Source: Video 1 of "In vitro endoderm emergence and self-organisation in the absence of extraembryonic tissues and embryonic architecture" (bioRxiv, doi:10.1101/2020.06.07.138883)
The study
The authors aggregate mouse embryonic stem cells into gastruloids, 3D models of early development without extraembryonic tissues, and follow cells expressing endodermal markers using immunostaining, live imaging and single-cell RNA data.

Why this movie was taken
To follow FoxA2-expressing cells live. The gastruloid is made from 750 TFoxA2 double reporter cells (E14, 129P2 background; T/Bra:GFP, FoxA2:tagRFP) and received the Wnt activator CHIR99021 from 48 h to 72 h after plating. FoxA2 is used as an early endoderm marker; TBra (Brachyury) as a marker of the primitive streak and of the gastruloid's posterior. Widefield imaging, 5 z-slices 27.5 µm apart, every 30 min. Left: brightfield merged with TBra (gold) and FoxA2 (blue). Middle and right, in grey: apparently TBra and FoxA2 alone, judging by the match with the merge. The clock appears to show hours:minutes of culture, 96:00 in the first frame and 127:00 in the last usable one. Scale bar 250 µm.

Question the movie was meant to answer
Where are FoxA2-expressing cells over time, relative to TBra-expressing cells, and how does their distribution change?

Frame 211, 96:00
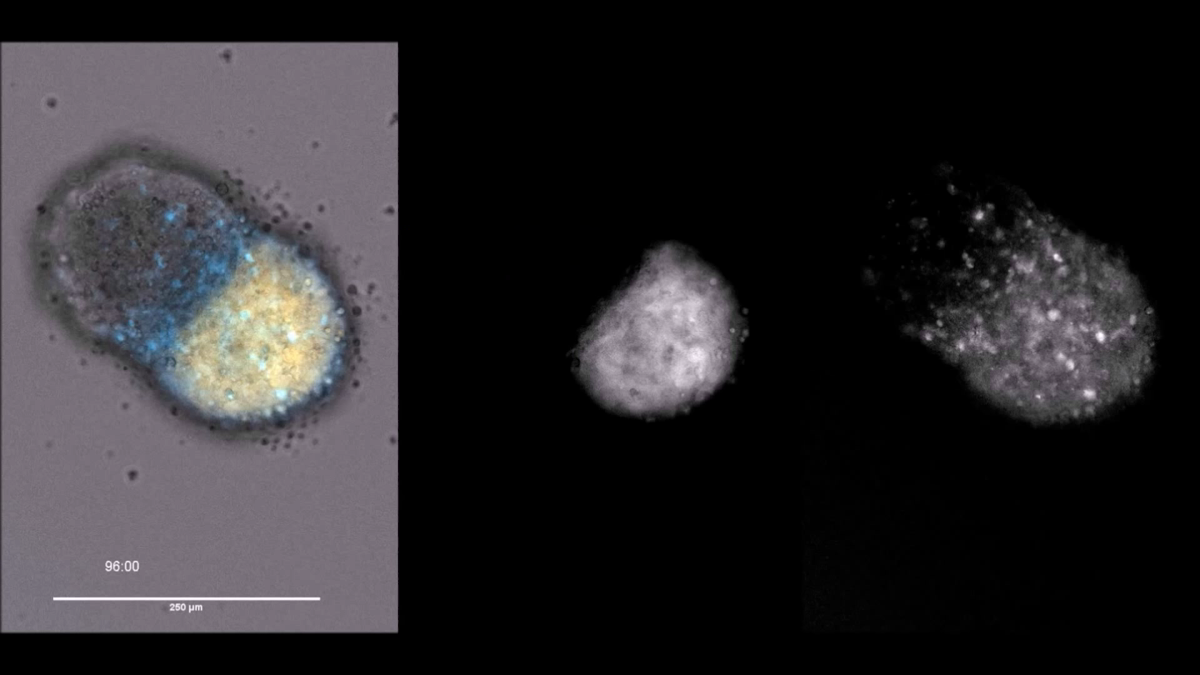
A gastruloid is a ball of mouse embryonic stem cells that breaks symmetry without extraembryonic tissue. The CHIR pulse from 48 to 72 h activates Wnt/β-catenin signalling, which induces TBra and a primitive-streak-like state. In other gastruloids, TBra, at first widespread, then becomes confined to one pole, the future posterior. In the embryo, FoxA2 marks anterior streak descendants, including definitive endoderm, but also node, notochord and floor plate, so the reporter alone does not prove endodermal fate. The movie asks whether FoxA2 cells stay with the TBra cells, disperse or gather into their own tissue.

At 96:00, a day after the pulse ended, this gastruloid is already polarised: TBra-expressing cells fill one rounded half, with a sharp boundary against a TBra-negative, presumably anterior half, and the outline narrows slightly where they meet. FoxA2 cells are not yet a compact tissue. They crowd just anterior to the TBra boundary and thin out as scattered spots farther forward. Weaker FoxA2 signal also spans the TBra domain, suggesting co-expression, though widefield blur or bleed-through could contribute. The boundary cells have probably lost TBra while keeping FoxA2, or were sorted out of the posterior; one frame cannot tell which. Some of the brightest specks may be dying cells.

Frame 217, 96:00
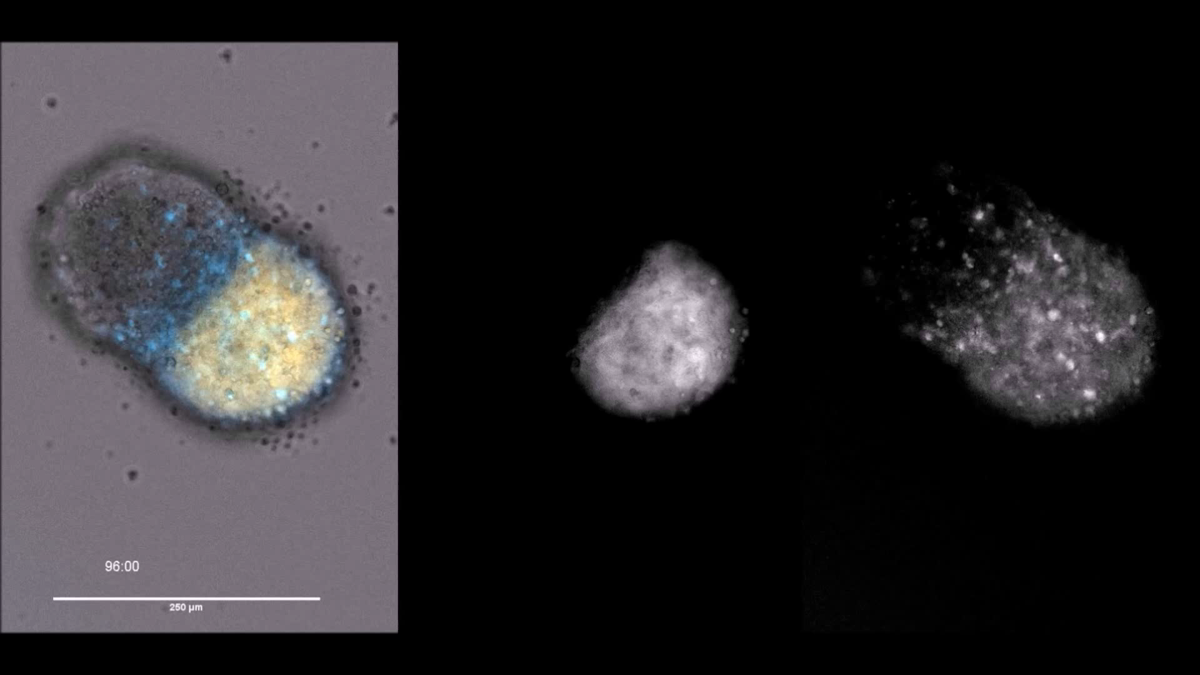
The gastruloid has not had time to do anything new: the clock still reads 96:00, and the TBra domain, the FoxA2 cells crowded along its anterior edge and even the individual bright specks are all in the same places. This is the same time point shown again, so it is not evidence that the TBra boundary is stable or that FoxA2 cells are stationary. Whether the boundary cells switched off TBra in place or were sorted out of the posterior remains open until the culture clock advances.

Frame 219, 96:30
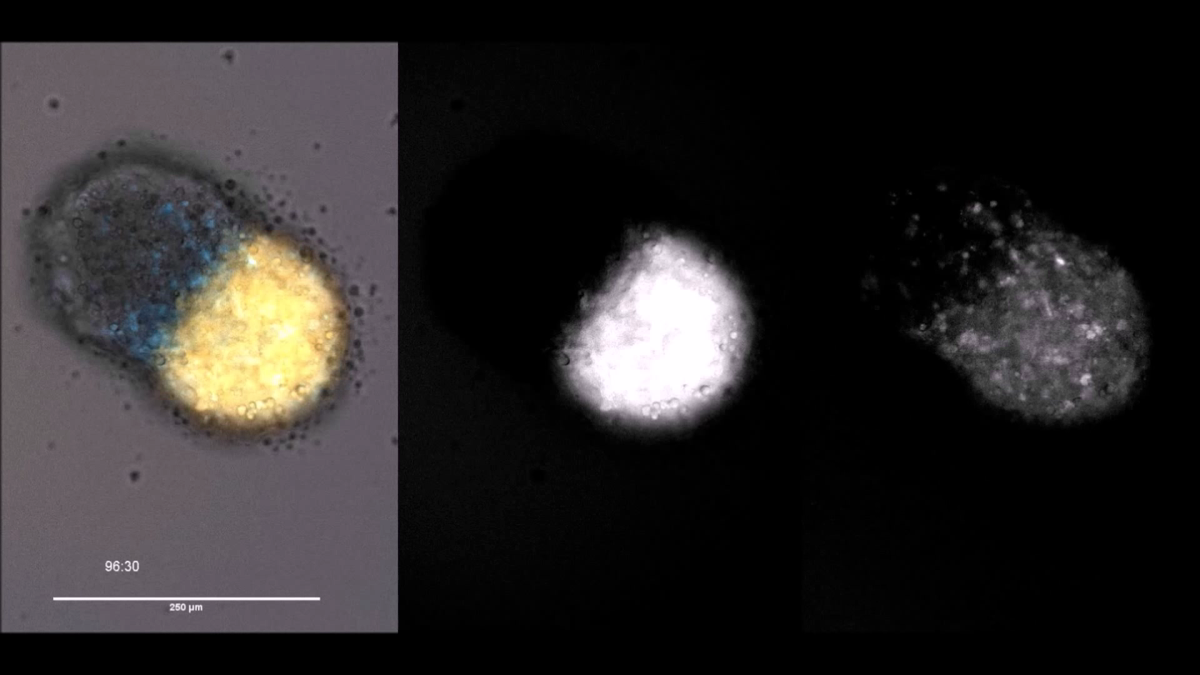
The gastruloid keeps the same organisation over this half hour: TBra-expressing cells still fill the posterior half up to the same boundary, and FoxA2 cells still crowd just anterior to it, with scattered ones farther forward. The jump in TBra signal is unlikely to be a burst of expression. GFP must be transcribed, translated and matured, so the whole domain would hardly brighten this much in 30 minutes. The background outside the tissue rises too, and the FoxA2 signal falls by about a fifth in the same step, which points to changed imaging or display in both channels.

FoxA2-expressing cells have not visibly left the posterior either. Their mottled signal persists there in the FoxA2 channel, dimmer than before, and the brighter TBra signal hides it in the merge. That it dims while TBra brightens also makes bleed-through from the TBra reporter a less likely source. Individual bright spots have changed in position or intensity, which could reflect local cell movement or different focus, but they cannot be followed reliably as cells. Neither loss of TBra in place nor sorting is yet favoured.

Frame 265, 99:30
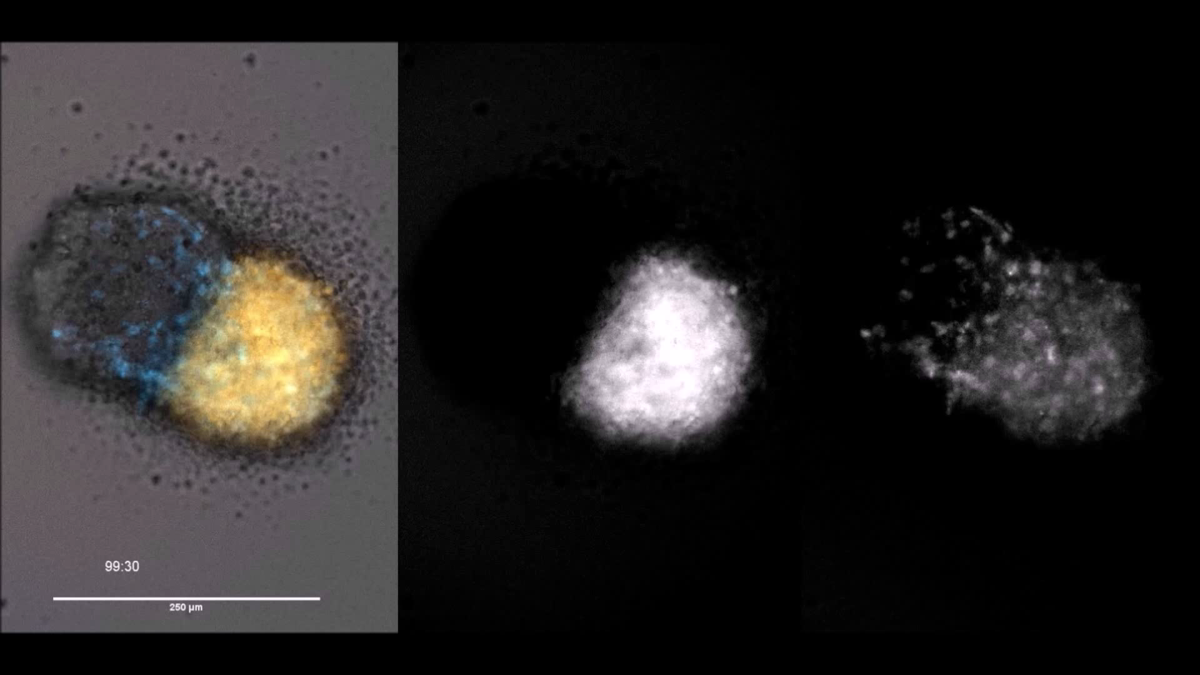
FoxA2-expressing cells anterior to the TBra boundary are becoming easier to see but stay mostly separate. From about 98:30 a few brighter ones stand out at the waist, and by 99:30 some two dozen to three dozen lie along the waist and the anterior flanks, around a FoxA2-poor centre. A few look elongated or line up in short rows. These could be cells making contacts, perhaps through E-cadherin, which FoxA2-high endoderm progenitors keep in the mouse embryo (PMC8277579), but movement during exposure or sharper focus could give the same look. No stream of cells visibly crosses from the posterior. The anterior cells show no obvious GFP, although a stable reporter should linger after TBra shuts off, so a very recent exit seems less likely, unless weak GFP falls below the display range.

The TBra domain keeps its sharp boundary while its signal fades and turns patchier, from gradual downregulation, dilution by growth, changed imaging or simply because less of it is saturated than at 96:30. Loose, rounded bodies accumulate around the gastruloid, probably shed and dying cells, while the main tissue stays intact.

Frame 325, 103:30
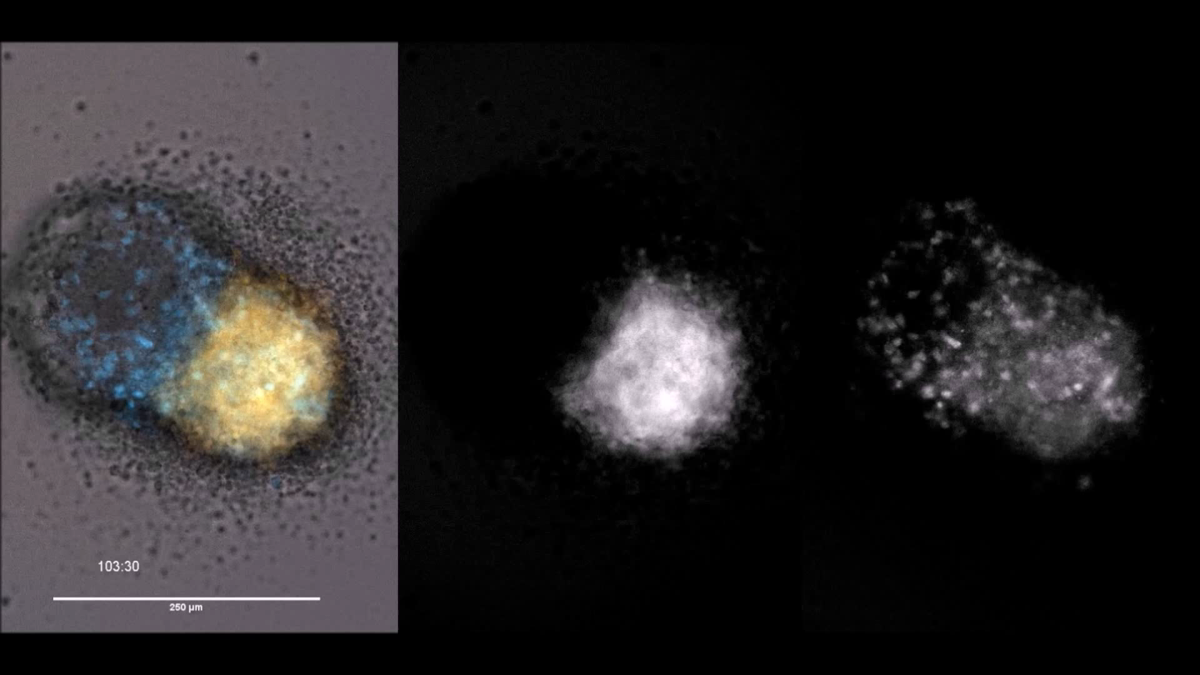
FoxA2-expressing cells now occupy more of the anterior half. At 99:30 they mainly lined the waist and flanks; by 103:30 many more bright cells lie through the anterior flank and ahead of the boundary, from about 36 distinguishable spots to about 60, although a FoxA2-poor centre remains. Anterior FoxA2 signal nearly doubles while the posterior signal does not fall, so a simple forward exit of posterior cells cannot account for it alone. Cells are probably accumulating the reporter, newly switching it on or dividing, with some spreading forward possible and a focus shift perhaps revealing more of them. They remain separate spots, dispersed rather than a coherent tissue.

The TBra domain becomes slightly smaller and frayed at its margins, and its boundary recedes a little on one side of the waist, where FoxA2 cells are present. This fits local TBra loss or cell rearrangement. Mottled FoxA2 signal persists within the posterior. The waist fills out somewhat, making the two halves look more like one ovoid, while more loose bodies surround it, some faintly GFP-positive and so probably shed from the posterior.

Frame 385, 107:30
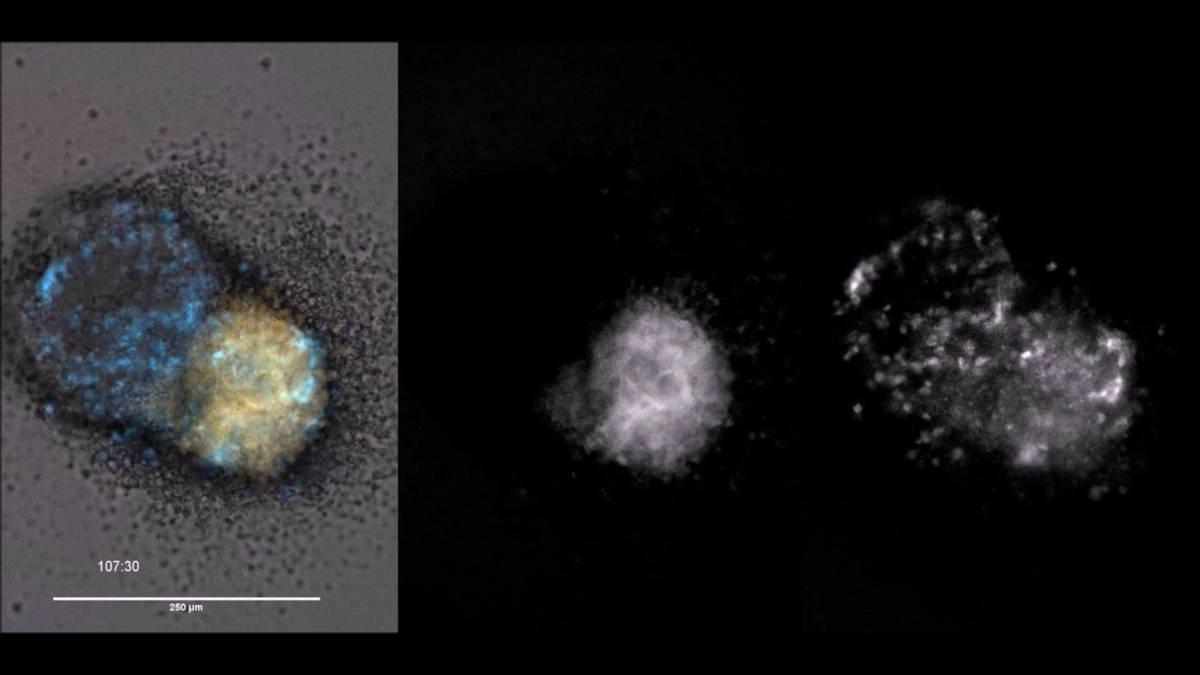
FoxA2-expressing cells are starting to gather locally. From about 106:00 a bright cluster builds near the anterior tip, and by 107:30 others form a short, nearly continuous band along one posterior flank and a patch on the other side of the posterior tip. Single cells elsewhere stay scattered around the FoxA2-poor anterior centre. Because the clusters strengthen over several time points, flicker is unlikely; cells may be meeting and adhering, or neighbours may be raising FoxA2 together. The posterior band lies at the margin of the TBra domain, so bright FoxA2 cells are not confined to the anterior, though widefield imaging cannot show whether they also express TBra.

The TBra domain contracts to a rounder core, leaving a shoulder of weak GFP at the waist. The shoulder dims more than the core, which favours local TBra shutdown with lingering reporter over uniform bleaching, although thinning or cell movement could contribute. The waist notches again on the opposite side, so its filling at 103:30 was temporary.

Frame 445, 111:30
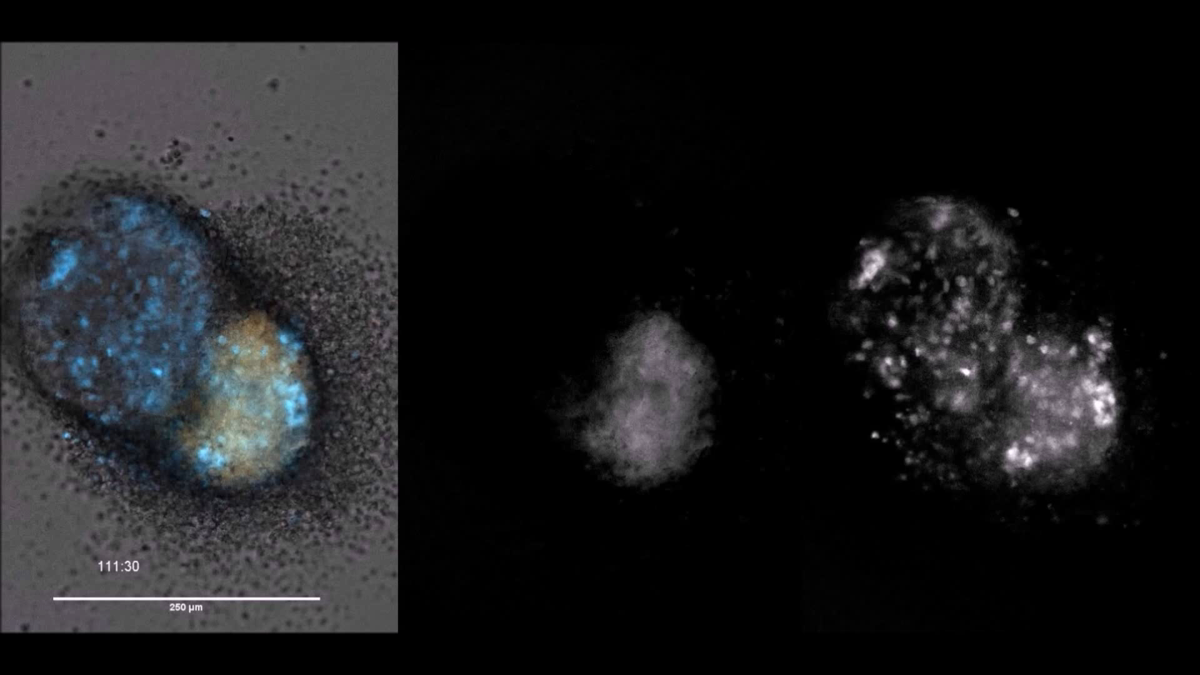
FoxA2-expressing cells are consolidating into a few lasting clusters at the surface. The anterior arc seen at 107:30 shortens and thickens into a compact patch, while the posterior-flank band and the patch across the posterior tip become brighter clumps at the edge of the TBra domain. All three persist in roughly the same places for hours, which favours stable adhesion or local FoxA2 upregulation over chance encounters. Single cells are not visibly streaming into them. Elsewhere FoxA2 cells remain scattered, and some now appear within the previously FoxA2-poor anterior centre, through movement, new expression or a focus shift. Total FoxA2 signal in the anterior keeps rising while the posterior total stays level, so new reporter is being made as well as rearranged. Clustering is local, not yet one coherent tissue.

The TBra domain dims gradually and narrows from a round core to an oval, and its waist shoulder nearly vanishes. Because FoxA2 signal stays bright, general defocus is unlikely; TBra is probably declining, though GFP bleaching could contribute. The waist is now notched on both sides, perhaps because the two cell populations are minimising contact.

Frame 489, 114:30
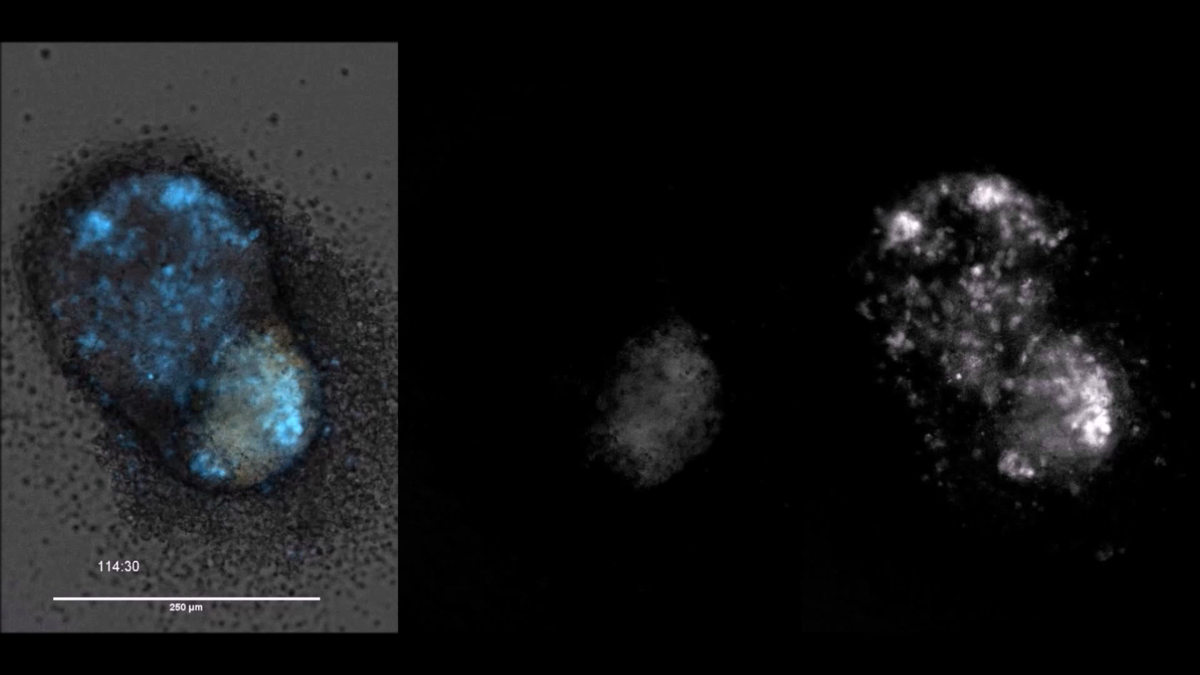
FoxA2-expressing cells are condensing into larger clusters, most clearly at the anterior tip. There a diffuse cap of signal gradually concentrates into a second compact patch by 114:30, about 75 µm from the earlier patch, which rounds up. FoxA2-poor gaps open around both while the scattered cells behind them remain. Brighter patches beside emptier surroundings favour local gathering through adhesion, although FoxA2 upregulation or focus could contribute.

On the posterior flank, separate clumps join into a nearly continuous band. One clump keeps a ring of bright cells around a dark centre for over two hours, until the centre becomes hard to see at 114:30. This could be an early epithelial rosette or lumen, or FoxA2 cells enclosing negative ones; without polarity markers neither is proven.

The TBra domain dims further and narrows, its brighter core losing more than a quarter of its area since 111:30, but it stays in the posterior. Where its weak-GFP shoulder had been, a wedge of dense tissue with almost no TBra or FoxA2 signal now lies beside the waist, perhaps cells that left the TBra state without keeping FoxA2, or negative cells that moved in. FoxA2 cells are clustering at both the TBra margin and the distant anterior tip, rather than at a single site.

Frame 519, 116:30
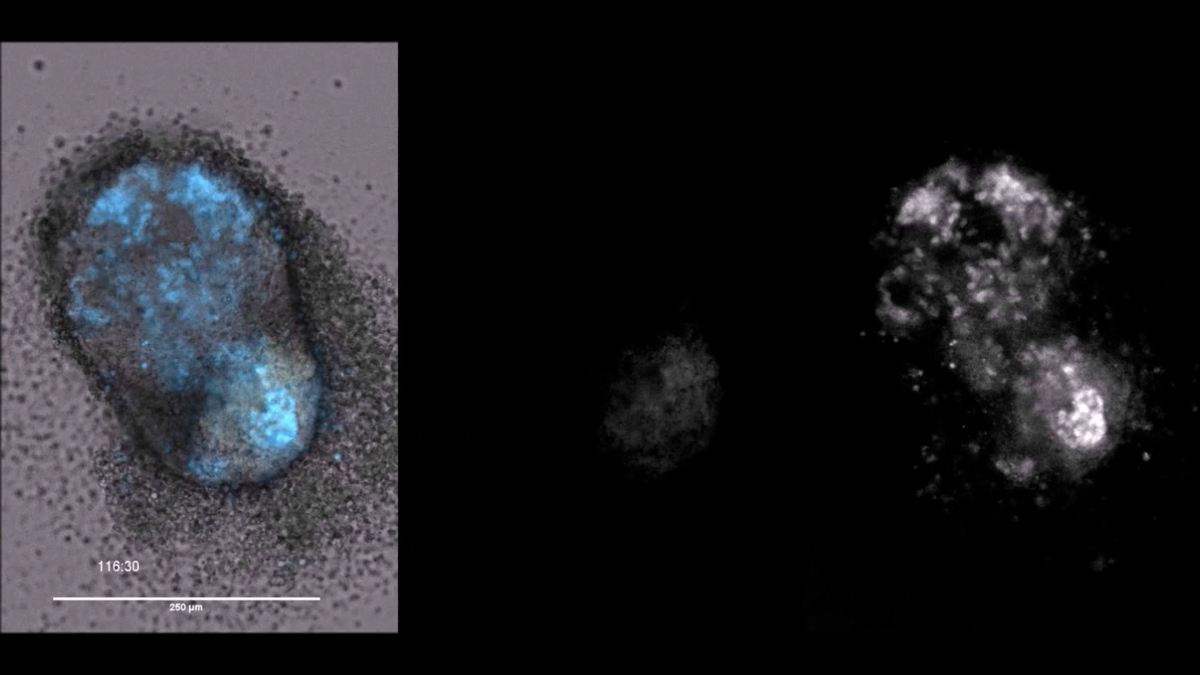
FoxA2-expressing cells are now organising differently at the two ends. On the posterior flank, the band draws together into a compact, sharply bounded body that lies slightly farther in from the margin, with small dark gaps among its bright cells. This suggests strong mutual adhesion and possibly early epithelial organisation, although a tilt of the gastruloid or a focus change could also shift and sharpen it. The clump at the posterior tip fades meanwhile, so not every cluster is growing.

At the anterior tip, the two patches broaden along the flank and toward each other, around a FoxA2-poor gap. They are not simply condensing, as I suggested at 114:30; neighbours may be joining them or raising FoxA2. On the anterior flank, an arc of cells appears by 115:30 and curves into a ring around a dark centre roughly 20–30 µm across, either a lumen or enclosed FoxA2-negative cells.

TBra signal fades further and is now strongest on the waist side of the posterior rather than toward its tip. The dense wedge of tissue negative for both markers fills the waist on one side, straightening the outline there.

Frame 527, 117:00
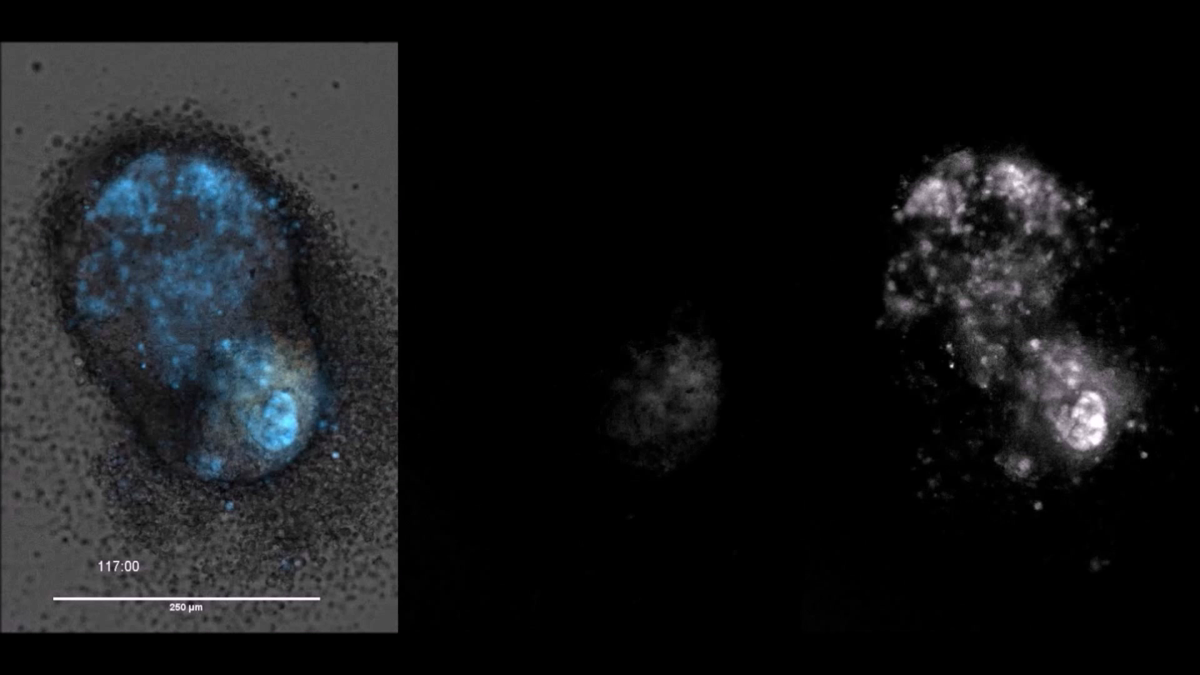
The FoxA2-expressing body on the posterior flank is becoming smoother and more closed. At 116:30 it was a lumpy group with small dark gaps; by 117:00 it is an oval with a nearly continuous bright rim around a few larger, elongated gaps. Cells that adhere strongly and pull their shared surface tight would round up like this, and the rim could be an early epithelial wall around small lumens. Still, this is a single half-hour step, and a focus change could contribute, since the FoxA2 cells in the middle of the anterior half look blurrier at the same time.

The ring on the anterior flank now looks broken into separate spots around its dark centre, so my reading of it as a lumen is weakened. The two anterior-tip patches stay separate around their FoxA2-poor gap, and the small posterior-tip clump persists as a compact spot. The weak TBra domain keeps its place, with the oval body still inside its flank.

